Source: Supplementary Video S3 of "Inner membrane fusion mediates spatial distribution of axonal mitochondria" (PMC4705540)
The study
The authors film mitochondria in single motor neuron axons within the segmental nerves of dissected third-instar Drosophila larvae. They track the movement and size of individual mitochondria by image analysis, to ask how fusion and fission relate to where mitochondria lie along the axon.

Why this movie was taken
It is one of several example movies illustrating how the behaviour of individual mitochondria is followed and checked by eye. Mitochondria carry mito-GFP (shown in grey; bright means mitochondrial GFP), driven by SG26-Gal4. The genotype is probably the control without knockdown, but the caption does not say so. Widefield fluorescence, 100x oil objective, one panel, in a region about 500 µm from the ventral ganglia. Frames are 2 s apart; the number at lower left is time in seconds, running from 878 to 1096 (an excerpt of a 40 min recording). Scale bar 5 µm. No arrows mark individual mitochondria in the frames shown, and the direction of the cell body is not stated.

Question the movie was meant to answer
How do individual mitochondria in this stretch of axon behave over time, and do their position, size, shape or number change?

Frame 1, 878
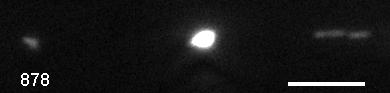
A motor neuron axon in the larval segmental nerve has to keep mitochondria along its whole length, supplying ATP and buffering calcium far from the cell body. Kinesin-1, linked through Milton and Miro, carries them outward along microtubules, dynein brings them back, and many sit anchored for long periods. In other work, Marf and Opa1 fuse the outer and inner membranes, while Drp1 divides them, so a mitochondrion's length reflects the balance of the two. Fusion also needs partners to meet, which in a thin axon depends largely on transport. The recording asks whether individual mitochondria here move, join, split or change size.

At this moment the stretch is sparsely populated, with mitochondria separated by several micrometres of axon containing no detectable mito-GFP. A short, dim mitochondrion lies at one end and a compact, very bright one about 1.5 µm long in the middle; its signal is saturated, so glare inflates its apparent size and could hide several packed organelles. At the other end, a thin, dim profile about 3.5 µm long has a faint gap: either two mitochondria end to end, or one with a narrowing. A single frame cannot show which are moving, or whether that gap is a division, a contact before fusion, or neither.

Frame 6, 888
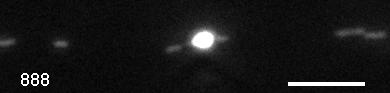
Motors are now moving most of the dim mitochondria while the bright one stays put, probably anchored or too bulky to haul. The short one seemed kinked at 878 because a second, smaller mitochondrion probably overlapped it: by 880 a faint one lies at the field edge behind it and it has lost about a third of its mito-GFP signal, as if its partner left the opposite way at roughly 0.7 µm/s. The short one then advances about 2 µm toward the bright one, mostly at 0.2-0.3 µm/s, a stop-and-go pace suggesting microtubule motors rather than diffusion. At 886 another enters behind it.

Until 884 the bright mitochondrion shows almost nothing beside it; by 886 thin processes emerge on both sides, and by 888 the one nearer the short mitochondrion appears separate. They are leaving in opposite directions, so plus- and minus-end motors probably both act here. They may have been lying alongside, hidden by glare, or have been pulled out and divided off; the frames cannot distinguish these.

The profile with the gap now reads as two mitochondria: the leading one slips back alongside its partner at 884, then moves ahead again. They still touch but remain laterally offset, so contact has not visibly led to fusion.

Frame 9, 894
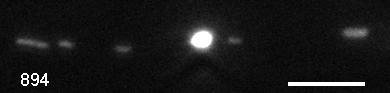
Both mitochondria that emerged beside the bright one are now clearly separate and still travelling in opposite directions, supporting transport by opposing motors along the axon. The faster one covers about 3.3 µm, slowing from roughly 0.7 to 0.4 µm/s, while its counterpart creeps away at about 0.15 µm/s. The bright mitochondrion barely shifts, so its neighbours are not simply drifting with the axon. Whether they divided from it or had been hidden alongside remains open.

The incoming mitochondrion is fully in view, about 2 µm long. It slows as it closes to within about 0.6 µm of the short one, which has almost paused; they do not touch.

The touching pair separates by a visible gap at 890, confirming two mitochondria, then the leading one reverses. By 894 they form one shorter, brighter, thicker profile. That fits side-by-side overlap better than end-to-end fusion, which should give a longer organelle; overlap alone does not show that their membranes joined.

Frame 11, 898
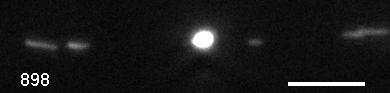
Opposing transport has brought two mitochondria together. The faster one that left the bright mitochondrion runs at about 0.6 µm/s to 896 and still faster by 898, when it meets the short mitochondrion coming the other way. They were each about 1.1-1.3 µm long; one profile about 1.5 µm long and brighter now stands in their place. That is much shorter than the two end to end, so they probably overlap, passing or docked side by side. Such encounters give Marf and Opa1 a chance to act, but whether the membranes joined depends on whether they separate again. The longer incoming mitochondrion keeps following, still about 0.7 µm behind.

On the other side of the bright mitochondrion, which remains in place, the slow departing one speeds up from about 0.2 to 0.45 µm/s, as in stop-and-go motor transport.

The overlapped pair slides apart again: one end stays put while the leading mitochondrion, still laterally offset, extends the profile from 1.7 to at least 3 µm, reaching the field edge. This supports overlap rather than completed fusion.

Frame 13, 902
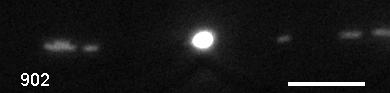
Opposing motors carry the two overlapped mitochondria past each other, so their meeting was most likely a crossing rather than lasting fusion. At 900 they and the follower form one stepped chain about 3.4 µm long. By 902 a mitochondrion about 1 µm long, probably the original short one, has emerged toward the bright one. The reverse-moving one now probably lies beside the follower, which looks thicker in its middle but keeps its length of about 2 µm. The follower advances at a steady 0.3 µm/s, so the encounter does not visibly stall it. A brief fusion with exchange of contents followed by fission would need a contents label to exclude.

The pair at the field edge also parts, with a gap of about 0.7 µm by 902, as the rear mitochondrion barely moves and its partner pulls ahead. This again favours contact without stable fusion. The small mitochondrion behind them keeps approaching at 0.45-0.5 µm/s, while the bright one remains in place.

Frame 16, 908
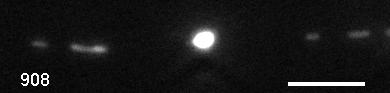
The crossing is now confirmed: the reverse-moving mitochondrion clears the follower's rear by 908, still about 1.1 µm long, and a gap of about 1.5 µm opens between them. It creeps at only about 0.1 µm/s while alongside and then leaves at about 0.45 µm/s. This may be crowding, a brief tether or an ordinary motor pause. Its unchanged length argues against lasting fusion.

The follower keeps its steady 0.3 µm/s and catches the short mitochondrion, which has slowed to about 0.1 µm/s. Together they make a profile about 2.4 µm long, shorter than their roughly 3.1 µm end to end, and brighter at the leading end where the short one should lie. That fits partial overlap; fusion with shortening remains possible until they are seen to part or stay joined.

Beyond the bright mitochondrion, still anchored, the rear member of the former pair backs up at about 0.2 µm/s by 906, then runs forward at 0.4 µm/s. Such a reversal suggests both motor types are available to one organelle. The small mitochondrion approaching it slows from about 0.35 to 0.2 µm/s without contact.

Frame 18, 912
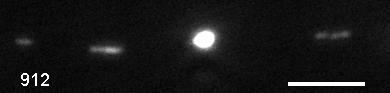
A reversal, probably a change in which motors dominate, brings two mitochondria beyond the anchored bright one into end-to-end contact. The rear member of the former pair, running forward until 908, runs back about 1.2 µm by 910 (roughly 0.6 µm/s) and then stops. The small mitochondrion keeps approaching at about 0.15 µm/s. By 912 they form a profile about 2.3 µm long, close to their summed lengths, with a faint dip at the junction. That arrangement could permit fusion but does not show it; the former partner has left the field.

On the other side, the follower and short mitochondrion advance together. The rear end speeds up from about 0.25 to 0.35 µm/s while the brighter zone moves at only about 0.15-0.2 µm/s, dropping back from the leading tip. The profile shortens slightly, to about 2.2 µm. This suggests the follower is sliding past the slower short one, though fusion is not excluded.

The mitochondrion that crossed them slows from about 0.3 to 0.2 µm/s.

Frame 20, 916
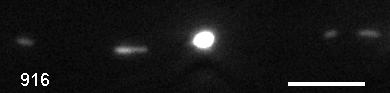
A faster mitochondrion slides along a slower one while both head for the anchored bright mitochondrion, which points to independent transport along one axon rather than fusion. The combined profile keeps a length of about 2.2 µm, close to the follower's own, while both its ends advance at about 0.4 µm/s. The brighter zone moves at only 0.2-0.25 µm/s, passing from the leading half at 912 to the middle at 914 and toward the rear by 916. That is expected if the short mitochondrion adds its mito-GFP signal wherever the follower overlaps it. It has not emerged behind, so this is not yet an overtake; parting would settle the matter.

Beyond the bright mitochondrion, the end-to-end contact ends by 914. The larger partner resumes its forward run at 0.4-0.55 µm/s while the small one creeps at 0.1-0.15 µm/s, opening a gap of about 1.3 µm. Neither clearly changes length, arguing against lasting fusion, though transient fusion would be invisible here.

The mitochondrion that crossed earlier has paused.

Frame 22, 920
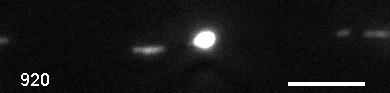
The short mitochondrion and the follower keep sliding along each other without parting. The brighter zone, which had dropped toward the rear, moves forward to about mid-profile by 918 at about 0.4 µm/s while the profile's ends advance at only 0.1 µm/s; by 920 the ends move at 0.45 µm/s and the zone stays mid-profile. Length stays near 2.1-2.2 µm. Two overlapping mitochondria with separately varying motor speeds would explain this; a fused organelle with shifting thickness or matrix signal is now a fairer alternative.

The mitochondrion that crossed them resumes at about 0.5 µm/s after its pause and starts leaving the field.

Beyond the anchored bright mitochondrion, the larger partner's rear advances slightly, then stalls, while the small one closes the gap to about 0.8 µm. The larger profile now reaches the field edge, at least 1.8 µm long against 1.4 µm before. Its former partner may have returned to abut it, since faint signal was already at that edge; true elongation cannot be judged there.

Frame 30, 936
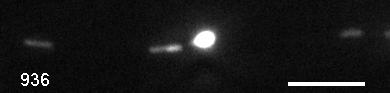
The paired mitochondria stall about 0.7 µm short of the anchored bright one, yet their brighter zone keeps moving, favouring sliding overlap again over a fused organelle. The profile slows from about 0.2 µm/s to nearly nothing after 928 and stays 2.1-2.2 µm long. The zone falls toward the rear by 926, then travels along the almost stationary profile into its leading part by 936. The short mitochondrion probably continues beside a paused follower; matrix or thickness redistribution within one organelle remains possible.

Beyond the bright mitochondrion, the small one closes to about 0.35 µm from the larger by 926 without visibly merging, and both run toward the field edge. By 936 a mitochondrion about 1.4 µm long has returned at roughly 0.7 µm/s. Its length matches the larger one, suggesting another motor reversal, but it could be a newcomer.

Behind the follower, the earlier crosser leaves, and a mitochondrion about 1.9 µm long enters at 0.35-0.55 µm/s. Its greater length suggests a new arrival. Traffic, more than changing organelle size, is altering the local population.

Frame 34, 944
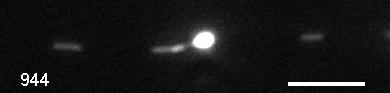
A thin mito-GFP-containing process now links the paused pair to the anchored bright mitochondrion, the first sign that they may touch. The gap is still dark at 938, but a faint strand spans its roughly 0.7 µm at 940 and persists, weaker at 942, to 944. Motors may be drawing a thin tubule from either side, or the short mitochondrion may be edging out in front. The strand could also be two tips meeting within the resolution limit, so it does not establish fusion. The pair itself advances only about 0.1-0.2 µm, and its brighter zone now stays in the leading part, so the sliding seen earlier has largely paused.

Traffic converges on this site from both sides. The new arrival behind the pair advances at 0.15-0.3 µm/s, keeping its length near 1.9 µm. Beyond the bright mitochondrion, the returning one goes from about 0.4 to 0.1-0.2 µm/s, then runs at nearly 0.6 µm/s, still about 1.4 µm long: stop-and-go transport without visible fusion or fission. Another waits at the field edge.

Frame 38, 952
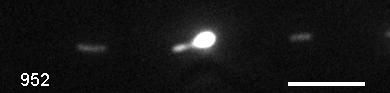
The dim follower is now pulled against the anchored bright mitochondrion, and at least part of it has probably slid alongside. The pair's rear advances 1.4 µm, slowing from about 0.25 to 0.1 µm/s, while the bright mitochondrion stays put and its visible neighbour shortens from 2.2 to about 1.3 µm, including the thinner link. After an early step forward, the brighter zone stalls and the dim tail keeps closing on it. By 952 a stub about 0.9 µm long, close to the short mitochondrion's length, sits at the rear with a dimmer neck ahead. This again favours two sliding organelles over one fused one. Glare hides the follower's front, so overlap, fusion or retraction into the bright mitochondrion cannot be separated, and nothing has emerged beyond.

The returning mitochondrion runs at 0.4 µm/s, pauses, creeps forward, then backs away about 0.4 µm by 952, suggesting another motor reversal 4-5 µm short of contact. The new arrival speeds up from about 0.15 to 0.25 µm/s without clearly changing length.

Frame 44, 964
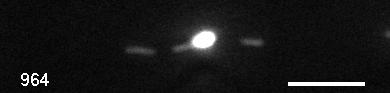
The follower is partly hauled back out from beside the anchored bright mitochondrion, so its disappearance there was reversible and not a lasting absorption. Its rear retreats about 0.7 µm by 956, exposing some 2.1 µm, close to its full length. A dim tail appears behind the brighter zone at 954, as expected if it slides backward past the short mitochondrion. By 958 the rear has returned about 0.6 µm and then holds still. At 960 the brighter zone abuts the bright mitochondrion, and afterwards only a dim tail of about 1.4 µm remains. The short mitochondrion has probably slid alongside into the glare; its fusion there, or stretching and thinning of one joined organelle, remains possible. Nothing emerges beyond.

The mitochondrion on the far side backs away at 0.45 µm/s, reverses after 954 and runs inward at up to 0.7 µm/s, ending about 1.7 µm away. The new arrival slows from 0.4 to 0.1 µm/s, then resumes, about 1.1 µm from the tail. Both keep their lengths: transport is crowding organelles around the anchored one.

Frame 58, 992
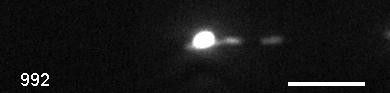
The axon's mitochondria now seem to move past the anchored bright one, which favours a bypass over lasting fusion with it. The new arrival reaches the follower's exposed tail by 968, forming a chain about 2.9 µm long. The chain's rear then advances at about 0.25-0.3 µm/s until 976 and slows sharply as only a stub of about 0.4 µm remains. By 982 a dim process has emerged on the opposite side, initially angled, and its tip extends at about 0.2 µm/s before stalling near 988. By 992 it has a brighter segment joined to the bright mitochondrion by a thin neck. The short mitochondrion, with the follower or the new arrival behind it, could look like this, but glare hides the handover; a tubule drawn from the bright mitochondrion, or a fused organelle, remains possible.

The far-side mitochondrion approaches to about 1 µm, then backs away in bursts. The emerging tip comes within about 0.3 µm of it by 988 before it withdraws again. The far-side mitochondrion keeps its length, so this near encounter brought no visible fusion.

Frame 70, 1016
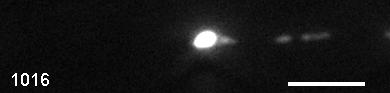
Opposing transport carries mitochondria past one another beside the anchored bright organelle. At 996 the far-side mitochondrion runs inward at about 0.3 µm/s and meets the emerging segment, and by 1004 their joined profile has drawn about 1 µm clear. By 1008 a process about 1.5 µm long has left the profile's inner end and reaches the bright mitochondrion, while the profile has lost nearly a third of its mito-GFP signal, about what the far-side mitochondrion carried. So it has most likely crossed the outgoing traffic and come to rest partly in the glare, its outer end drawing back by 1012. Its signal leaves as it came, arguing against lasting fusion.

The outgoing profile is about 1.9 µm long and doubly bright at 1008, stretches to 2.8 µm as it dims by 1012, then parts by 1016 into mitochondria about 1.0 and 1.8 µm long. These match the short mitochondrion and the new arrival in length and brightness, so both have probably passed the bright one overlapped. The tail behind it vanishes by 1000, as that predicts. Division of one organelle is possible, but the earlier doubled brightness favours sliding apart. The follower is unaccounted for and may still lie hidden.

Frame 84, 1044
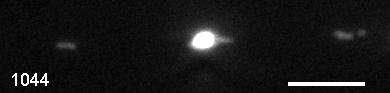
The longer outward mitochondrion, probably the new arrival, becomes a good candidate for fission. It stays about 1.6-1.9 µm long as it slows, and from 1026 a dip appears nearer its rear, before its shorter neighbour reaches it. The dip deepens by 1028-1032, and by 1038 a leading part about 1.2 µm long has parted and runs toward the field edge. Its signal was fairly even while it crossed the field alone, so division, in other work the job of Drp1, is likelier than two organelles held end to end, though the latter would look alike.

Meanwhile the short mitochondrion runs at up to 0.5 µm/s, closes a 1.6 µm gap and slides over the rear part. Their profile, about 1.4 µm long by 1038-1044, carries more signal than the short one alone, as overlap predicts. By 1042 a tiny mitochondrion about 0.5 µm long comes inward from the edge.

The process beside the bright mitochondrion, probably the far-side mitochondrion's outer end, retreats about 0.5 µm, re-extends and thickens by 1040, then thins, never detaching.

From the opposite side, a newcomer about 1.3 µm long runs in at 0.4 µm/s, then slows to about 0.2 µm/s, its length unchanged.

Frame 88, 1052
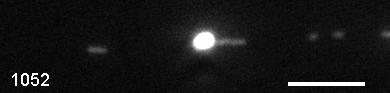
Opposing motors sort a crowded cluster into three mitochondria beyond the anchored bright one, so the profile about 1.4 µm long at 1044 was probably two organelles overlapping. By 1046 a mitochondrion about 1 µm long, offset to one side, has passed the tiny one ahead. It pauses, then runs toward the field edge at about 0.5 µm/s; its length and brightness match the short mitochondrion. A stationary one about 0.6 µm long stays where the longer mitochondrion's rear part lay. This piece and the leading part seen at 1038 together match the longer mitochondrion's former length and mito-GFP signal, which strengthens the case that it divided. The tiny one runs inward at 0.3-0.5 µm/s, merges with the stationary one into a brighter dot at 1048, and emerges beyond it by 1052. That continuous run fits a crossing better than fusion and fission.

The process beside the bright mitochondrion extends about 0.8 µm, nearly all after 1048, accelerating to 0.2 µm/s while its base stays attached: a neighbour sliding free or a motor-pulled tubule.

From the other side, the newcomer advances, slips back slightly, then reaches 0.6 µm/s, its length unchanged.

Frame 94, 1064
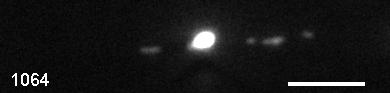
The anchored bright mitochondrion finally releases the process beside it, and what comes free soon parts in two. It is clear by 1056, about 2 µm long. A process has been visible on this side since the far-side mitochondrion came to rest there, so that organelle is probably part of it, though it is about 0.6 µm longer than before; the unaccounted follower is another candidate. A faint shoulder also appears on the bright organelle's opposite side.

The tiny mitochondrion runs inward at up to 0.5 µm/s, then backs slightly by 1060, about 0.8 µm from the released one. By 1062 a dot lies behind a rod. A crossing would require the tiny one to reverse and reach about 1.1 µm/s; more simply, a trailing piece about 0.6 µm long separates while the front meets the tiny one. This may be fission. But the profile was brighter at its rear at 1058 and even again at 1060, as if a small mitochondrion were sliding along a longer one. By 1064 the rod spans 1.5 µm and is brighter at its leading end, fitting overlap with the tiny one; fusion is possible.

The formerly stationary mitochondrion bursts inward at about 0.8 µm/s after 1060, and the newcomer accelerates to nearly 0.5 µm/s, its length unchanged.

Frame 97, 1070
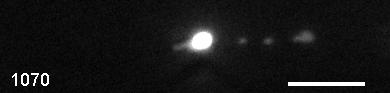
Opposing motors unpack the crowded stretch, and the rod and its trailing piece now move as separate organelles. By 1066 a dot emerges behind the rod as the rod runs outward at about 0.4 µm/s. This is probably the tiny mitochondrion, which had overlapped the rod's leading end and slid back along it at about 0.4 µm/s. The dot already trailing the rod was therefore the piece that separated earlier. The rod, about 1.4 µm long, has the far-side mitochondrion's length and nearly its brightness, so the piece may have been a small mitochondrion held against it; fission of a longer organelle would look the same. The two dots combine at 1068 and part by 1070. The smooth outward speed-up of the trailing piece, from 0.1 to 0.3 µm/s, fits a crossing better than fusion and fission.

The rod slows briefly, then meets the mitochondrion that had stopped after its inward burst. They form an end-to-end profile of about 1.9 µm at 1068 and a thicker one of 1.4 µm at 1070, which favours overlap; fusion is unresolved.

On the other side, the newcomer slows to 0.2 µm/s, then reaches the anchored bright mitochondrion at nearly 0.5 µm/s. Contact is visible, but glare hides whether their membranes join.

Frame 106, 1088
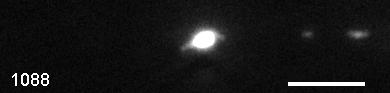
Opposing motors untangle the outward group, supporting the overlap reading at 1070. By 1074 that profile has separated into a rod about 1.4 µm long and a short mitochondrion of about 0.6 µm, matching their earlier end-to-end sum. The short one stalls while the trailing piece closes on it at 0.2-0.25 µm/s and joins it at 1078. By 1082 one dot remains there and the rod's profile has grown backward to about 1.8 µm. The piece has most likely passed the paused one and met the rod; the brighter zone then moves from rear to middle as the profile shortens to 1.4 µm. That suggests sliding overlap, though fusion of piece and rod is possible.

The tiny mitochondrion creeps inward, then reaches the anchored bright one at about 0.45 µm/s by 1078, leaving a shoulder there. Opposite, the newcomer's tail vanishes by 1074, but a process reappears by 1082 and extends slightly. The newcomer may have slipped back, or the tiny one crossed; glare conceals any fusion.

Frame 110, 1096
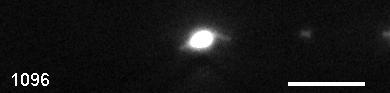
Motors carry the rod and its probable passenger out of the field, while the short mitochondrion stays paused. The rod's rear barely moves until 1090, yet its brighter zone shifts from middle to leading end at about 0.3 µm/s; the whole profile then runs outward at 0.3-0.45 µm/s, keeping about 1.5-1.6 µm until the edge cuts it off. This fits the trailing piece sliding along the rod, but it leaves before they can part, so fusion remains possible.

The anchored bright mitochondrion shifts only about 0.2 µm. Its outward process lengthens to nearly 1 µm, mostly after 1094, and stays attached, while the opposite one persists. The newcomer sliding past, the tiny one backing out or a pulled tubule could explain this.

Over the excerpt, transport repeatedly changes positions and local numbers. Most contacts separate or look like crossings. The best fission candidate is the longer outward mitochondrion that parted at 1026-1038, whose rear part is probably the short one still paused here; the parting at 1062 is weaker. No fusion is demonstrated, and glare and overlap leave brief fusion possible.

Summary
A motor axon distributes mitochondria by microtubule transport, in which kinesin and dynein move the organelles and anchoring holds some in place. Here one very bright mitochondrion stays near its place from 878 to 1096, while dimmer ones run past or toward it in both directions, pausing and reversing, mostly at 0.1-0.7 µm/s. Two mitochondria emerge beside it at 886 and leave in opposite directions. One meets an oncoming mitochondrion at 898 and has cleared it and its follower by 908. The short mitochondrion and follower then travel together, their brighter zone shifting along the profile, stall near the bright one after 928 and slide into its glare by 964. A segment emerges on the far side by 982-992 and is free by about 1000. The far-side mitochondrion crosses it and reaches the bright one at 1008, and by 1016 the segment has parted into what are probably the short mitochondrion and the new arrival. The longer of these shows a dip from 1026 and has parted by 1038. Another profile is released by 1056 and leaves a trailing piece by 1062. The newcomer arrives at 1070 and the tiny mitochondrion by 1078. At 1096 processes flank the bright mitochondrion and few others remain in view.

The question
The movie answers this partly. Positions and local numbers clearly change through transport: compare 878, 908, 944 and 1096. Most mitochondria followed in isolation keep their length, such as the crosser at 908 and the newcomer at 1044. Profiles lengthen, shorten and brighten mainly when mitochondria meet; several separate again, with total signal near the sum of the partners (898-908, 1004-1008, 1070-1082), so overlap explains most apparent size changes. The authors present the movie as fission of a moving mitochondrion, without marking which in these frames. The best candidate is the one about 1.8 µm long that dips from 1026 and becomes parts about 1.2 and 0.6 µm long, which together keep its length and signal. The parting at 1062 is weaker, because a small mitochondrion riding on a longer one fits as well. No fusion is demonstrated. Glare, overlap and a single matrix label leave brief fusion possible, and one site cannot show how size varies along the axon.

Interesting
The anchored mitochondrion may hold some traffic while letting other mitochondria pass. The short mitochondrion and the new arrival probably went by, yet the far-side mitochondrion came to rest beside it from 1008 to about 1056, despite earlier runs of 0.3-0.7 µm/s, and the follower was not clearly seen to leave. Crowding, tethering or transient fusion could cause this; my confidence is moderate because glare hides identities. Photoactivating single mitochondria before arrival would test passage and content exchange.

Mitochondria may slide along one another while travelling together: the brighter zone moves within a nearly fixed-length profile at 912-920 and 926-936. This suggests separate motors or tracks, with moderate confidence, since a fused organelle with shifting thickness could look similar. Two-colour labelling or super-resolution imaging would distinguish them.

The anchored organelle's saturated signal and immobility could reflect a cluster, a swollen mitochondrion or high mito-GFP content. Its brightness and near-immobility are clear, but the cause is a guess. Shorter exposures, correlative electron microscopy, and membrane-potential and Ca²⁺ reporters would help, as would testing whether its position coincides with a microtubule gap or docking protein.

